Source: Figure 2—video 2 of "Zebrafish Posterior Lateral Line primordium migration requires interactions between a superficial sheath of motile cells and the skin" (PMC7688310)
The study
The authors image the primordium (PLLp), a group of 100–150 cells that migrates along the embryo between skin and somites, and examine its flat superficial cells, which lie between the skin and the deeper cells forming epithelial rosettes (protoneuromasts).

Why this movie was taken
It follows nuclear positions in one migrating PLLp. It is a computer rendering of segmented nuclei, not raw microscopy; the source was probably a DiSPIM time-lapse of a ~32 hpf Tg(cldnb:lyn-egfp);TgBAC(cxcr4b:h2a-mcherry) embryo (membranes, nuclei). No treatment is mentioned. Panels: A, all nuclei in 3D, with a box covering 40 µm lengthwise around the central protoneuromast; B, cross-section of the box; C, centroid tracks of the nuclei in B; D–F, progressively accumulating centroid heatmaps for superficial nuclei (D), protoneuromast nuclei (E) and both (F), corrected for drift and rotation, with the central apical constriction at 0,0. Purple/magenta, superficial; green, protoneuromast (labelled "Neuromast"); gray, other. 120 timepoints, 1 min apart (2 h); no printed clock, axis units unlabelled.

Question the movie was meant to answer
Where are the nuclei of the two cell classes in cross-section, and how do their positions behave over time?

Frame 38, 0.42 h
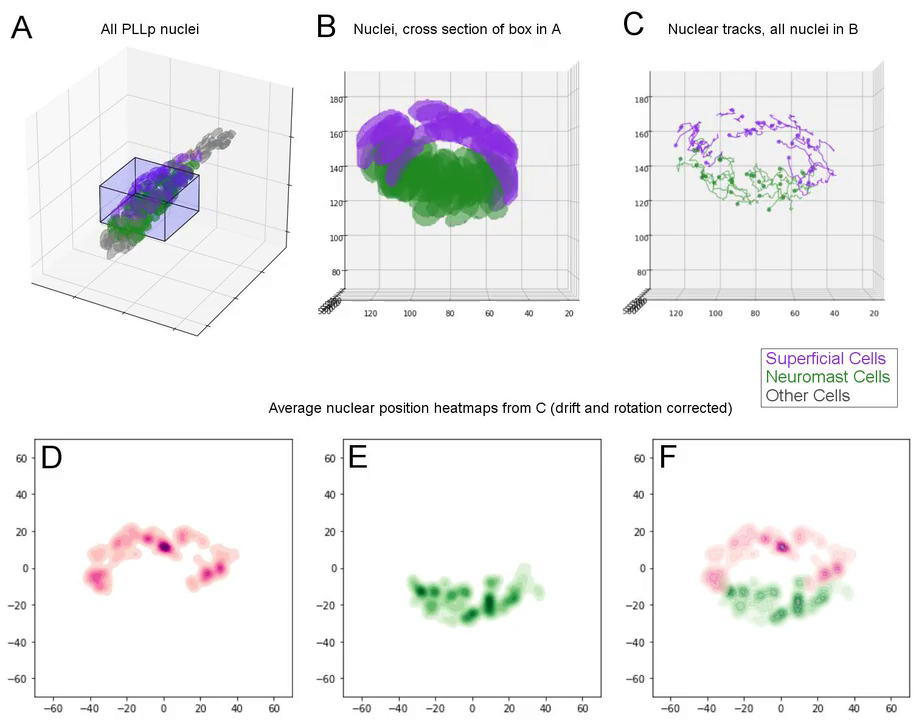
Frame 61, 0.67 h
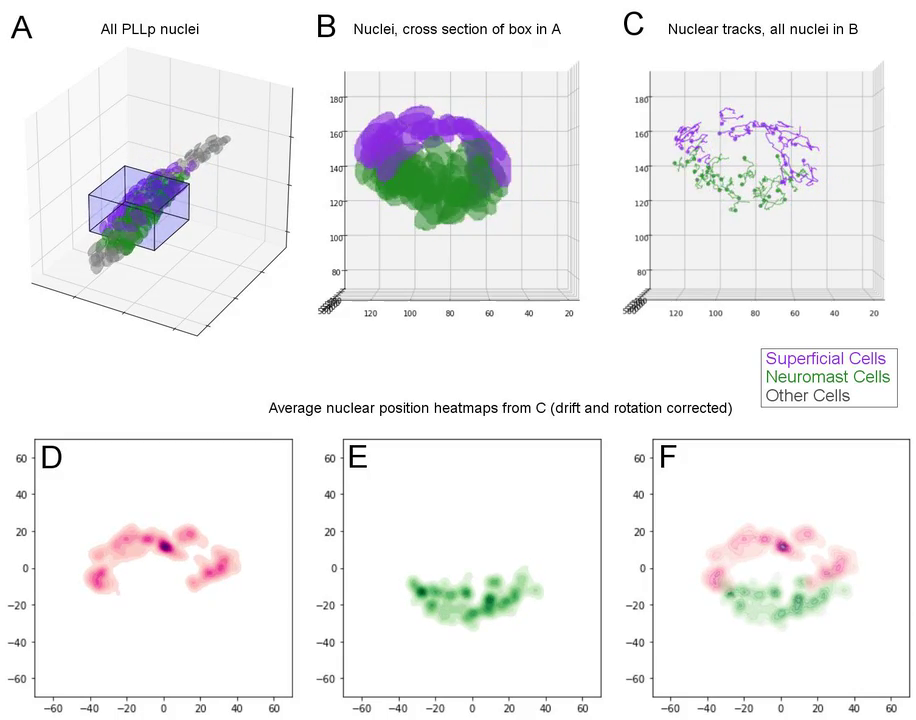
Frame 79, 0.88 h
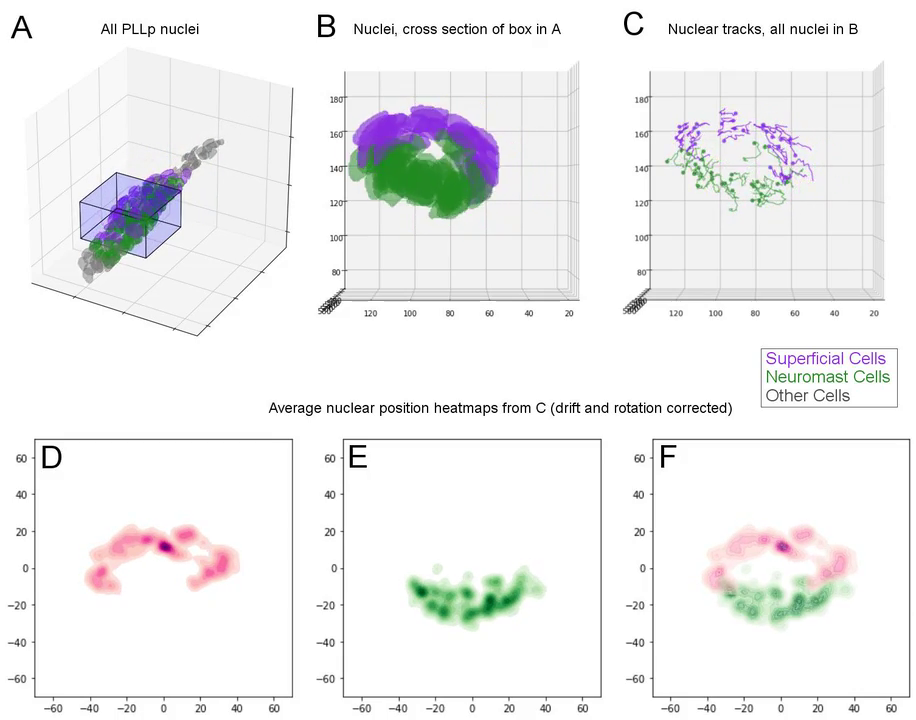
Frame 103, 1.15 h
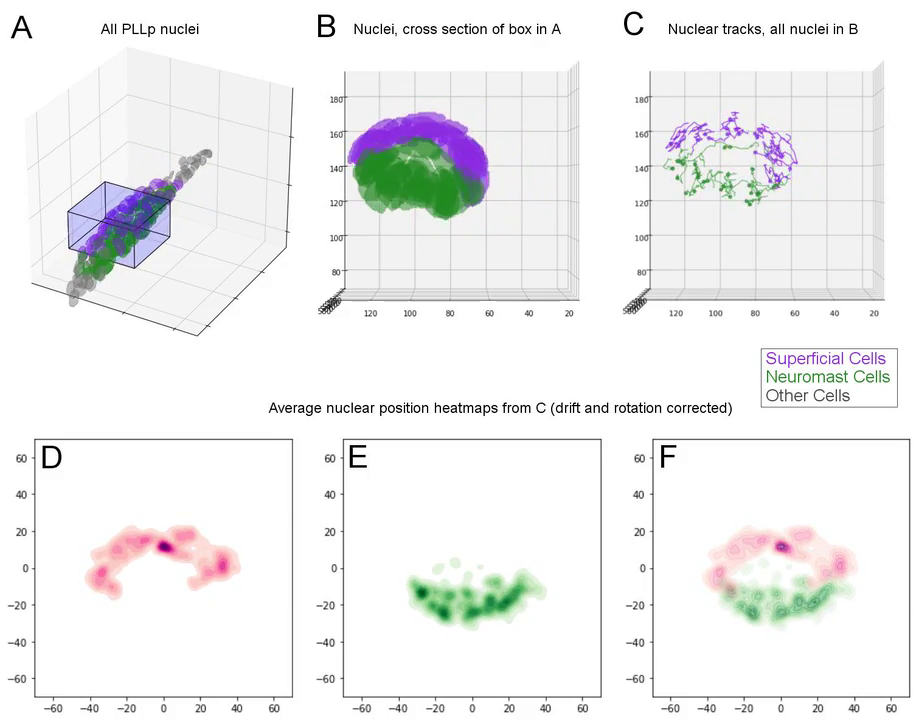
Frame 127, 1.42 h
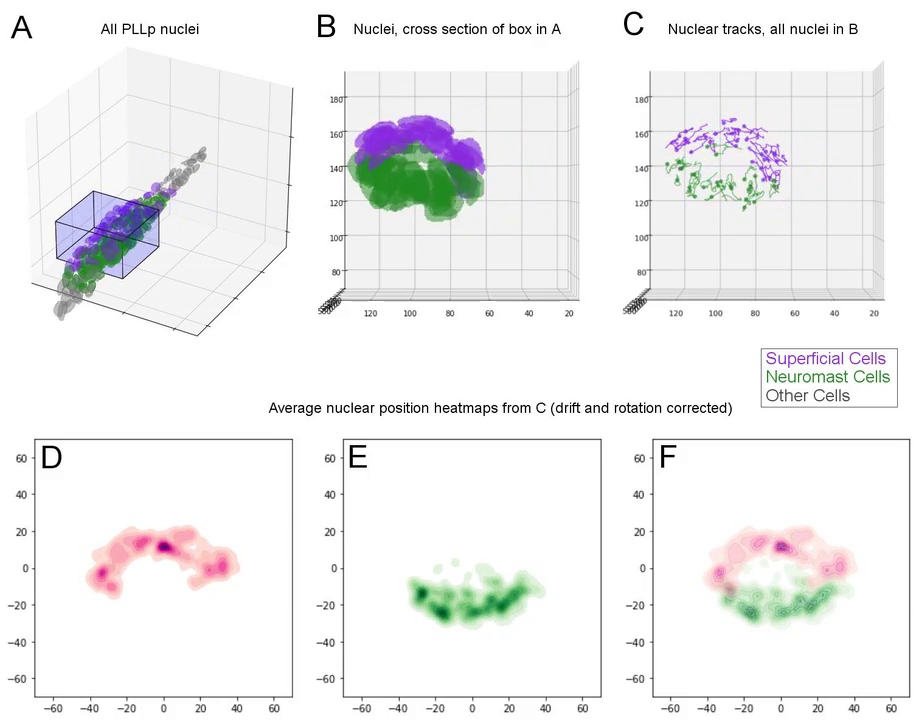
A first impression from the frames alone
A protoneuromast nucleus climbs to the rosette apex and stays there for at least about 35 minutes without a discernible division. Seen: from about 0.6 h a nucleus rises out of the middle of the basal bowl. It reaches the underside of the arch by about 0.84 h, and an apical nucleus is still there near 1.42 h. Corrected map E gains faint density at about constriction height, so roll alone does not explain it. Known: epithelial nuclei usually rise apically shortly before mitosis, then daughters move back. No daughter pair can be made out here, and the stay looks long for a pre-mitotic visit. Inference: this could be a stalled or slow G2, a central hair-cell progenitor taking its place before deposition, or a rosette cell losing its wedge shape. It matters because the background leads one to expect basal nuclei in apically constricted cells. Nucleus identity across the whole stay rests on following a crowded projection.

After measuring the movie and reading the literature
Several rosette nuclei, not one, reach the apex
In one reconstructed migrating zebrafish sense-organ primordium, at least two nuclei labelled as deep rosette cells rise to the height of the rosette's pinched apex and overlap in the end-on view before separating, so an apparent 35-minute stay of one nucleus cannot be told apart from several nuclei in succession.

What could not be tested comes first: position along the primordium, division and cell identity. The movie is a rendering of one primordium, with no raw nuclei, no markers and no replicate.

Protoneuromast cells are wedge-shaped: their tips meet at an apical constriction and their nuclei normally lie near the base. The first reader saw one nucleus climb to the apex and remain at least 35 minutes. The climb is there; the single nucleus is not established.

There are 120 true timepoints, each third frame being a duplicate. In panel C one green nucleus (N1) climbs from about 144 to 153 axis units between minutes 43 and 50, against a bowl median of 124-132 and an arch at 155-162. A second (N2) rises from the opposite flank to 151-154 by minutes 53-59. They approach beneath the arch, overlap at minutes 69-71, and two dots are resolved again at 72-73. One then departs sideways and the other sinks a little. Two weaker candidates add to this: N3, which visits briefly, and N4, which joins from the bowl around minutes 90-95. So 2 of 4 candidates are secure as separate visitors. Their unambiguous stays at full height are about 21 and 15 minutes; anything longer needs an identity choice at the overlap. A 35-minute stay by one of them remains possible.

Roll alone is unlikely: the drift- and rotation-corrected map gains separate faint spots near constriction height, and the paper's Figure 2-figure supplement 2E draws central tracks there in several colours. The text read calls these nuclei basal and does not comment on the excursions.

Some measurements count against the tracks. N1 enters by a one-minute step at the 99th percentile of all steps and N3 by a similarly abrupt one; the movie has a global discontinuity at frames 90-91; the automatic count of upper-half nuclei is contaminated by track corners and is not zero early on; and a few apical dots are weakly green. Linking error or misclassification is therefore open for some, and the meeting may be apparent because 40 um of length is projected.

The cause is untested. Two dots that coexist before they overlap are not daughters born at that overlap, but either might be preparing to divide, or be a central hair-cell progenitor, which the paper says each rosette contains. Neither movie opened shows rosette nuclei in section. Five searches returned no evident account of apical nuclear visits in protoneuromasts, but such excursions are an ordinary expectation of a proliferating epithelium. The modest point left is that, in this one primordium, the 'basal' class includes at least two apical visitors that the paper plots without remark.

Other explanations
(a) One nucleus stalled in G2 or staying long. For: after the overlap one dot stays near the apex, and if it is N1 or N2 its stay passes 35 min. Against: identity is ambiguous at min 69-71; no cell-cycle readout. ~0.12 (the long stay alone, any cause, ~0.4).
(b) Pre-mitotic visit and division. For: known epithelial behaviour (recalled). Against: two dots already exist before the overlap, so the separation at min 72 is not evidence of daughters; cell counts cannot decide because nuclei enter and leave the box. ~0.35 for at least one nucleus.
(c) Central hair-cell progenitor settling at the apex. For: progenitors are central. Against: one dot leaves laterally, N3 falls back, no marker. ~0.3 for at least one.
(d) Misclassified superficial nucleus or linking error. For: dots lie just under the arch; abrupt entries of N1 and N3; weak chroma at some times; one leaves along the arch; no class or linking criterion for the timelapse in the Methods read. Against: N1 and N2 then climb gradually, and lie at y ~0 to +4 in map E, below most purple. ~0.25 for at least one.
(e) Nuclei at different levels along the 40 um box, perhaps away from the constriction. Cannot be excluded; it would make the meeting only apparent. ~0.4.
(f) Roll or drift alone. Against: separate spots in the corrected maps. ~0.05.

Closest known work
PMC7688310 (source, opened): nearest. Same data; plots the apical tracks but calls the class basal. What is left as new is only the minute-by-minute reading: at least 2 simultaneous visitors, with stays of >=15-21 min at full height, in one primordium.
PMC10820872 (opened, passages): proliferating leading/trailing cells and atoh1a progenitors within rosettes of the same tissue; no nuclear height tracking in the passages returned.
PMC10905750 (opened, passages): 3D cell and nuclear segmentation in mature 5 dpf neuromasts with central hair cells; different stage, no tracking in time in the passages returned.
PMC12190344, PMC13405218, PMC5235355, PMC7841142 (search openings only, not opened): rosette mechanics, Notch/Fgf, proliferation.
Five searches returned no paper evidently measuring apical nuclear visits in protoneuromasts. Interkinetic nuclear migration as the general kind is recalled knowledge, not tested.

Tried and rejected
Frame differencing on full int64 arrays ran out of memory, redone in a check. A nearest-neighbour tracker merged N1 and N2 after min 69 and ran N3 into N1 backwards; its apparent ~70-min single track was rejected and dots were listed and read frame by frame. The automatic upper-half count is inflated by track corners and lateral nuclei and is only a rough before/after. Some dots that look fixed for many minutes in a check, such as (86,144) and (101,144), were treated as corners or ends of drawn tracks, judged by eye. Panel B shows more than one pale nucleus under the arch but overlaps too much for volumes or mitosis. Panel A cannot give position along the primordium.

